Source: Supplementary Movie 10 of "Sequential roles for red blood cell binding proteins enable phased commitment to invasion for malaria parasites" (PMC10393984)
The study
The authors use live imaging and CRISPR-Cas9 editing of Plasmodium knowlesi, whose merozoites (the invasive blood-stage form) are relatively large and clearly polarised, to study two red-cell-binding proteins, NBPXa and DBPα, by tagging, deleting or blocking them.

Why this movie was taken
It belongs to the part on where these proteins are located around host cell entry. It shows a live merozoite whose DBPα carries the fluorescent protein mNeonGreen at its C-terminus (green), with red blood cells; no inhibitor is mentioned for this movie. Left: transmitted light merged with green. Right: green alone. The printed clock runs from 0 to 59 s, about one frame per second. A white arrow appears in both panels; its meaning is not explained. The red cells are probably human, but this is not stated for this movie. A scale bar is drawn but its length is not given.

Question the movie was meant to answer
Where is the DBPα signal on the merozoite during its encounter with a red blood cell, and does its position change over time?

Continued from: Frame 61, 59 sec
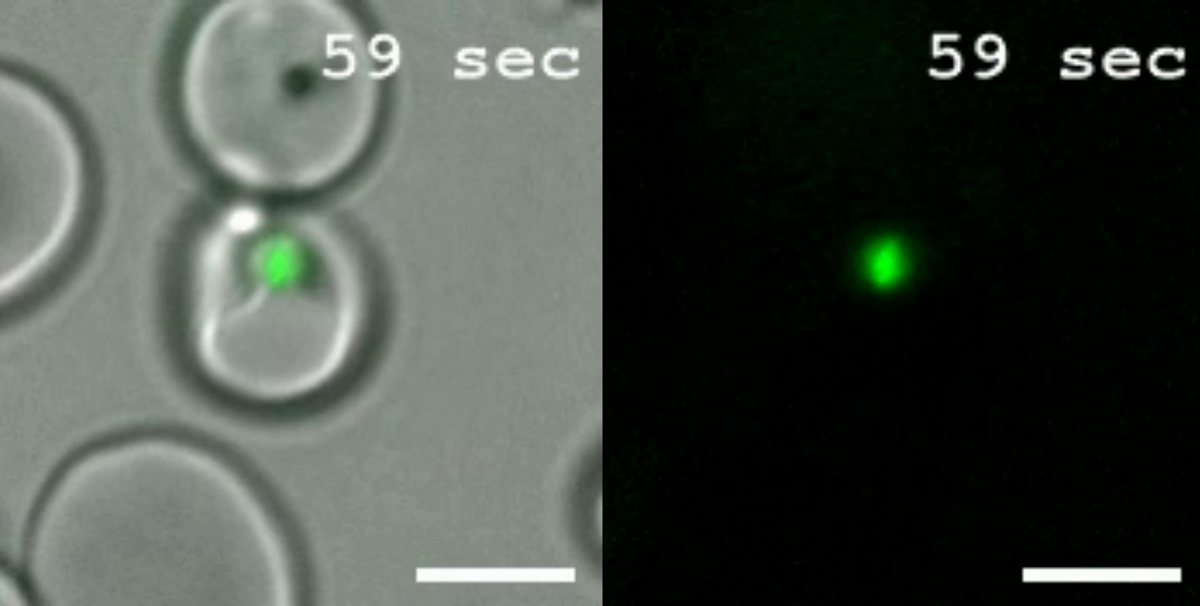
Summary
Before entry, merozoites glide over and deform the red cell, turn their apex onto its membrane and form a tight junction; this sequence is known from other work (PMC13212327). Two merozoites share the host here. One, elongated, shifts and pivots across it from 0 to 8 s, probably gliding, stretches and creases it around 6 s, bridges to a neighbouring cell at 9-10 s, then travels round the host's rim by 18 s and stays outside, rocking and sliding. The other, marked by the authors' arrow at 0 s, keeps one place on the rim and most likely enters between about 8 and 20 s. Its DBPα sits on its host-facing side at 07 s, its refractile rear fades from the rim at 11-13 s, and its DBPα moves inward from about 3.6 to 1.4 µm from the host's centre by 23 s. From 21 s the host puckers at that site, folds and recoils repeatedly, and narrows from about 7.4 to 6.5 µm by 56-59 s. The authors' transmitted-light movie of an entry shows the same puckering straight afterwards. No junction or vacuole membrane is resolved, so entry is inferred.

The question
The movie answers this partly. On the gliding merozoite DBPα is concentrated at one end, best seen at 8-9 s, with weaker signal along the body; that end is presumably apical. On the arrowed merozoite DBPα lies on the side facing the host at contact and stays on the leading, interior-facing side as the parasite moves in. At 29 s it forms the two foci the authors mark, about 0.6-0.7 µm apart, away from the rim. The foci later merge and separate several times and change direction, ending as one focus at 59 s, while total signal stays nearly constant from 30 s. Turning and defocus explain these later changes. DBPα is therefore retained on the parasite, mostly at its leading side through the probable entry; no rearward sweep or loss is visible, and secretion onto the surface cannot be judged.

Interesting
DBPα repeatedly resolves into two foci (28-30, 37-38, 43-46, 50-51 and 56 s). They could be paired apical clusters or opposite sides of a ring. I favour clusters, because at 29 s they lie opposite the rim where a closing junction would be. Three-dimensional imaging with the junction marker RON2 or RON4, plus labelling of surface-exposed DBPα, would separate these options.

The outer merozoite has a DBPα-bright tip at 18 s but shows no clear signal by 37 s, even when its refractile part looks sharp. It may have discharged its DBPα, though its tip could be out of focus. My confidence in discharge is low; volumetric imaging with a second, constitutive parasite marker would test it.

The host folds, recoils and narrows after 21 s, while the neighbouring cell keeps its width where it could be measured. This is probably the early host response to invasion, which other work in *P. falciparum* describes as a shift toward a spherical shape and then echinocytosis (PMC8206130). I am fairly confident of the narrowing, less of its cause, since the outer parasite, cell contact and tilt also contribute. Imaging single merozoites on membrane-labelled red cells, followed for minutes, would test it.

